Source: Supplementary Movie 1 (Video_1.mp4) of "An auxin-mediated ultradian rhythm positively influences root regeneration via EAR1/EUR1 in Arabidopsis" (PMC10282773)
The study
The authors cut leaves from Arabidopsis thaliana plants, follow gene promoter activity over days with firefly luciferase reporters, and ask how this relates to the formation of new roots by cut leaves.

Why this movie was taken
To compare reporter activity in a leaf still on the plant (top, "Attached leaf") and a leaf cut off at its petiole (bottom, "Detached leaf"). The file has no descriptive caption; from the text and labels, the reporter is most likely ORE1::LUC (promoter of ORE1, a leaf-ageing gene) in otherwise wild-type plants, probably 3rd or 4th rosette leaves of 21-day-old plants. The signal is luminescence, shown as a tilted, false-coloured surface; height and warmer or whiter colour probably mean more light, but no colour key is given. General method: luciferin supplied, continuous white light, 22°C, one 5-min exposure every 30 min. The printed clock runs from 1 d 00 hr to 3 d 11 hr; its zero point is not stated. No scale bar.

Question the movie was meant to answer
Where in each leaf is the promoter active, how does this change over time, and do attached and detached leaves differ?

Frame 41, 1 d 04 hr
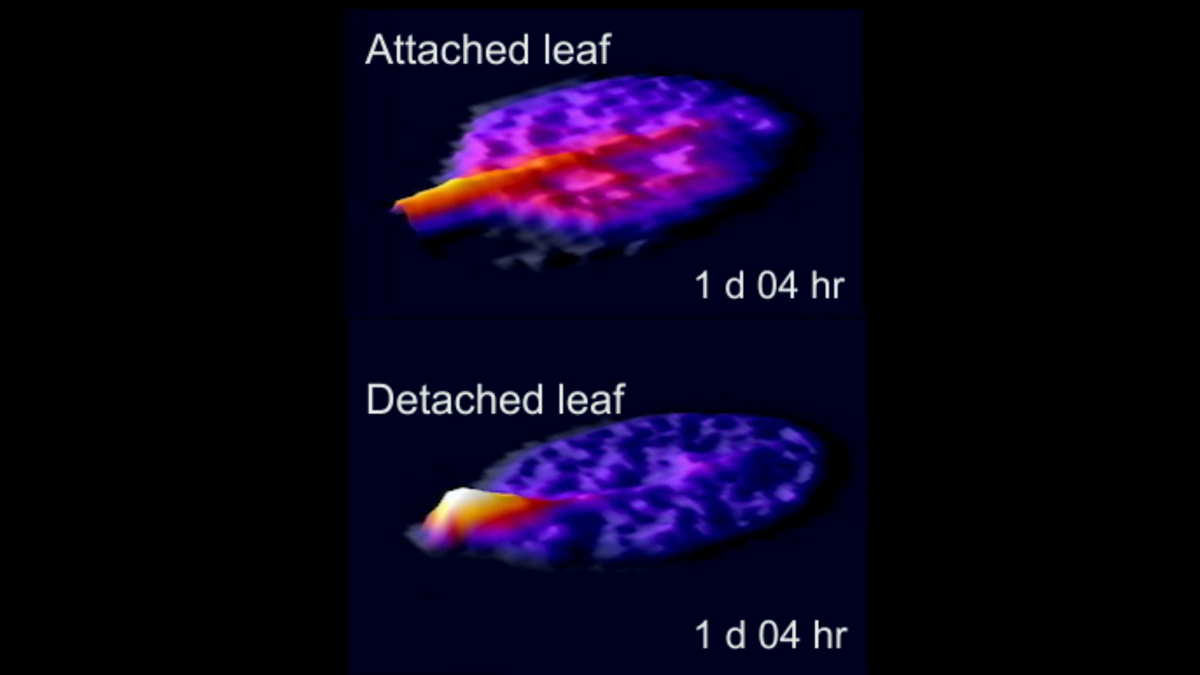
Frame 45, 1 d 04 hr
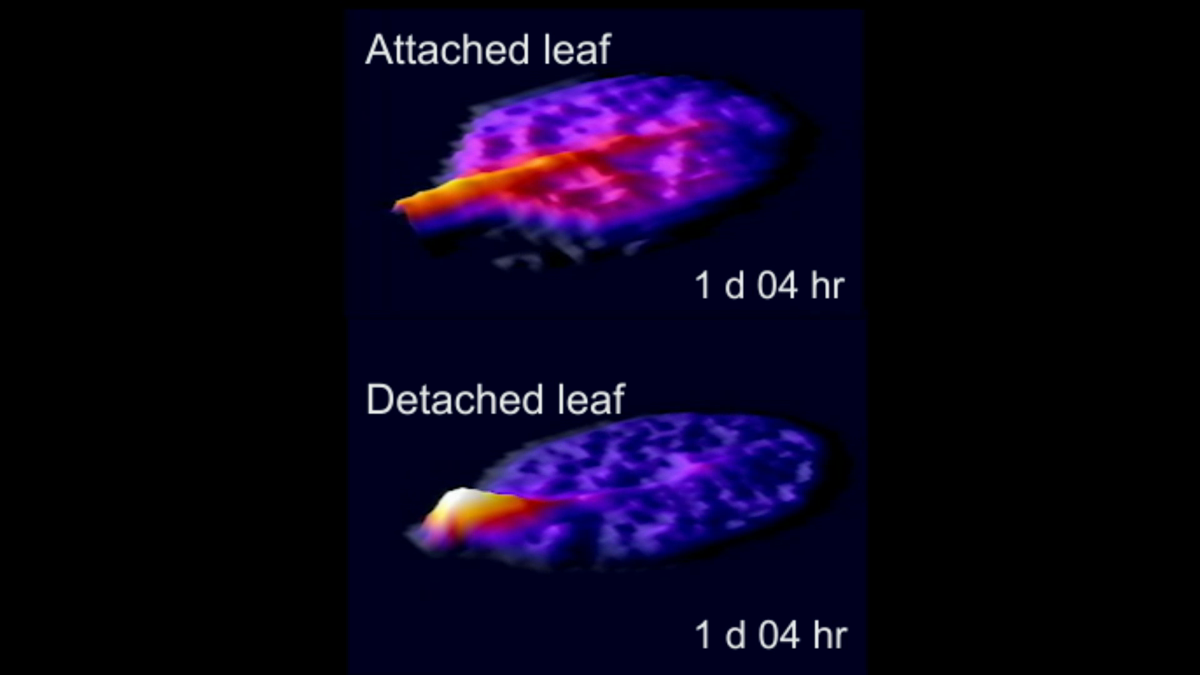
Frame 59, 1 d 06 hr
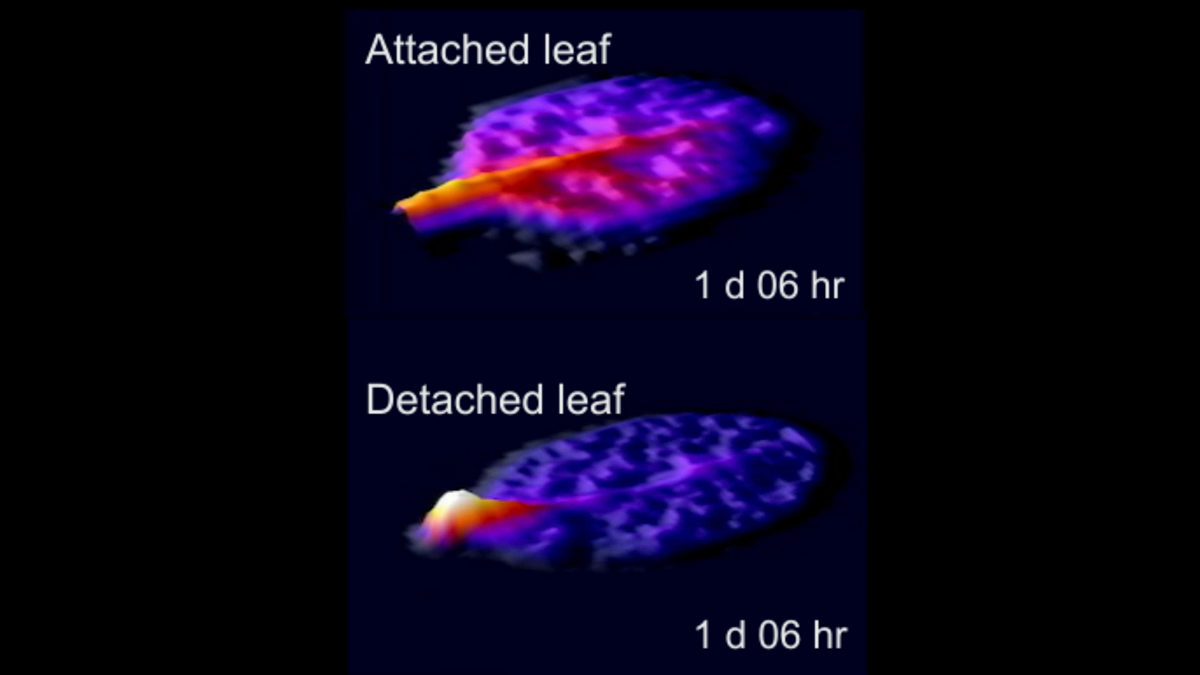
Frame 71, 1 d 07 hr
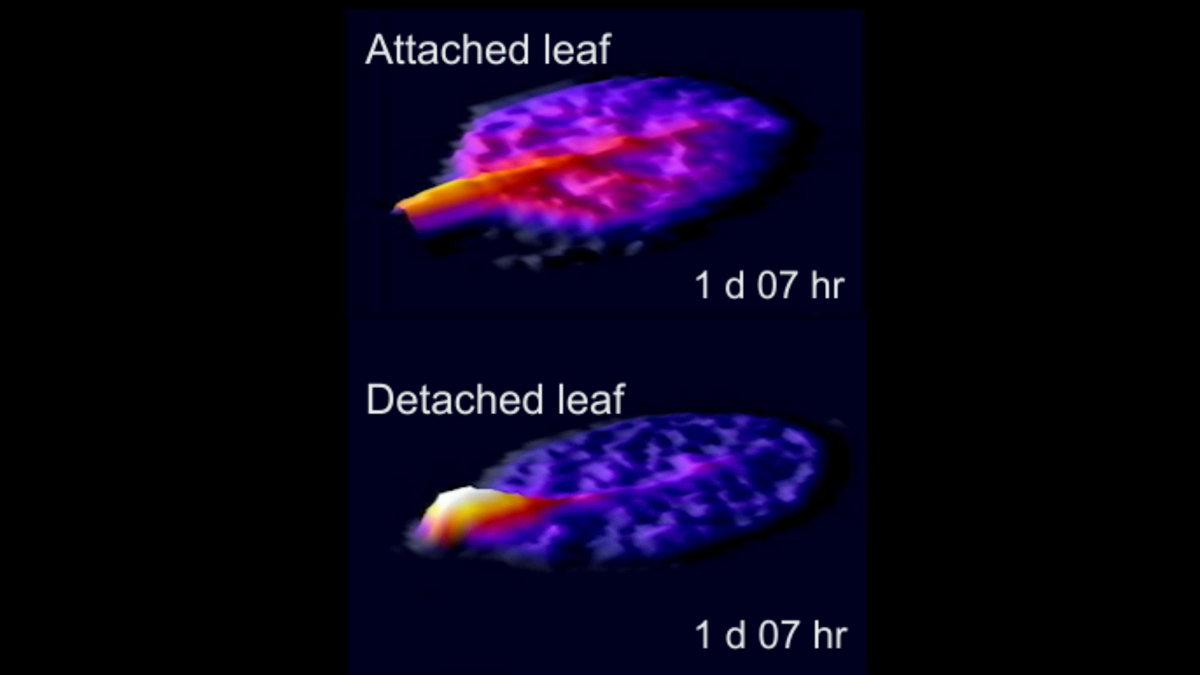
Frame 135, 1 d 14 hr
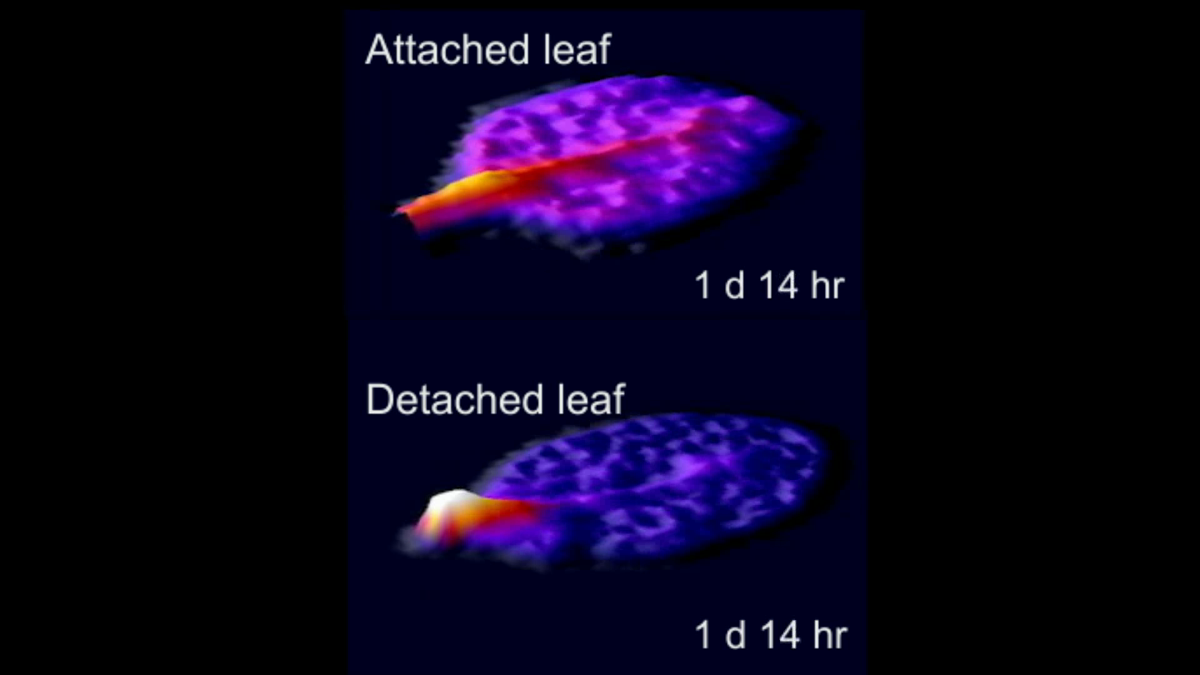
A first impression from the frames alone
Regular ultradian rhythm of reporter light in the cut leaf only. Seen: the shoulder and proximal midrib swell and shrink repeatedly (high near frames 81, 113, 162, 194; low near 97, 135, 178, 210). The earlier notes put this at about 14 cycles of 4.2 clock hours; the attached leaf does not follow. Known: luciferase with luciferin present is reported to last hours in plants, so deep rapid swings are hard to make through promoter pulses alone. Inference: the cut leaf may have a metabolic or hydraulic oscillation (ATP, oxygen, water, luciferin uptake), or pulsed hormone signalling. A cycling chamber or camera remains a serious alternative if the leaves were not imaged together.

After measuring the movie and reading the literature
Cut leaf's short light rhythm is already published
In this movie the one cut Arabidopsis leaf brightens and dims about 13 or 14 times while the one attached leaf does not, but this is the roughly 3-hour "excision rhythm" that the source paper was written to report, and the movie's printed clock does not give a reliable period.

One leaf is too few to establish a rhythm, and the movie has one cut and one attached leaf, with no light standard or temperature log. What can be said from it is that the cut leaf pulses and the attached leaf does not. The shoulder of the cut petiole peaks 13 times, every 39.6 +/- 2.7 frames, or 14 times with a weak first peak. Noise with the same memory does not reproduce this (p 0.003, the floor), and the late part passes alone. None of three attached regions passes (p 0.34-0.79), nor does background (p 0.70). The clipped cut end is only borderline, p 0.043. The swing is modest, 6-10% in display colour, and fades after about frame 365.

The printed clock cannot set the period. There are 94 attached and 187 detached images in one run. A cycle is 4.2 h by the clock, but 3.3 h if attached images are 30 min apart as in the Methods. I infer the second, because it meets the paper's 3.2-3.3 h. The first four detached frames also look like a late image placed first.

The finding is the paper's main result. Its title and abstract announce it; it plots attached leaves without the rhythm and cut leaves with it, 24 each, with wavelets and petiole images. The text cites this movie only for the attached leaf's broad glow.

The reader's causes cannot be tested in the movie. The paper supports a gene-level rhythm that needs EAR1/EUR1: three eur1 alleles and ear1-1 lack it and two complementation lines restore it. The T-DNA allele eur1-14 only brings it down to about threshold. RNA-seq finds 4,073 cycling transcripts, though over only about two cycles. Auxin evidence is mixed: high yucasin lowers the rhythm, but low doses and a triple yuc mutant do not. An energy or water contribution stays open, since the rhythm depends on light level and I found no constitutive-luciferase control. A cycling chamber is unlikely but was not excluded by any log.

One detail I did not find in the paper: the blade turned later than the shoulder, at 14 or 15 of 15 turning points in each of three regions, by 4-5 frames, more than a zero-lag simulation gives. The red channel is weaker, late at only 8 of 14 in the lower blade. It is one rendered leaf and one or two images of delay, so I leave it at 0.25. Against this, the main finding is certain to be known, and interest is low.

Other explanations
1. Cycling chamber or camera (0.03). For: the two panels have different image counts, so may be separate recordings; no logged temperature. Against: attached leaves, stems, roots and eur1/eur2 leaves lack the rhythm in the paper. Whether they shared a run with the rhythmic leaves is not stated in what I read.
2. Per-frame display rescaling (0.01). Against: shoulder colour and height rise together; the paper's raw counts oscillate.
3. Metabolic or water oscillation acting on luciferase: sole cause 0.07, contribution about 0.3. For: UR is strongest at 20 PAR and lower at 0, 2 and 50; the authors raise energy supply; a search of the paper for 35S or constitutive reporters returned no such control. Against: RNA-seq cycling, with the limits above; CCA1 and PRR7 reporters below the UR threshold and CAB2 just below. The objection that luciferase is too slow is weak: half-life near 2 h at 1 mM luciferin, longer at lower doses, and ATP judged unlikely to limit, but in mammalian cells at 37 C; the plants had 500 uM at 22 C.
4. Noise (below 0.01): surrogates in a check.

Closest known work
Nearest, opened: PMC10282773, the source paper; same organ, treatment, control and rhythm. It differs only in period label (about 3 h vs the clock's 4.2 h). What is left as new is a possible blade delay, in one leaf.
Opened, passages: PMC5117186, luciferase stability in mammalian cells; bears on the reader's objection only.
Abstract only: PMC9161171 (root clock; another organ) and PMC5301932 (YUCCA auxin after leaf detachment; no rhythm mentioned). Searches 17, 18, 26, 27 and 29 returned no other paper on a rhythm of this kind in excised leaves.

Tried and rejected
Extra detached images as simple averages of neighbours: residual 4.1 against neighbour difference 4.8, equal for odd and even, so not supported. Rhythm in attached leaf or background: none. Cut mound leading by 6-8 frames: unreliable, clipped and poorly correlated. First four detached frames as a true start: rejected. 30 min per detached image: gives 6.6 h, against the paper's plots. Blade lag as a detrending artefact: not supported by simulation. My earlier wording that the reader's frames match within 8 was wrong; it is 10. First script failed on a missing module.

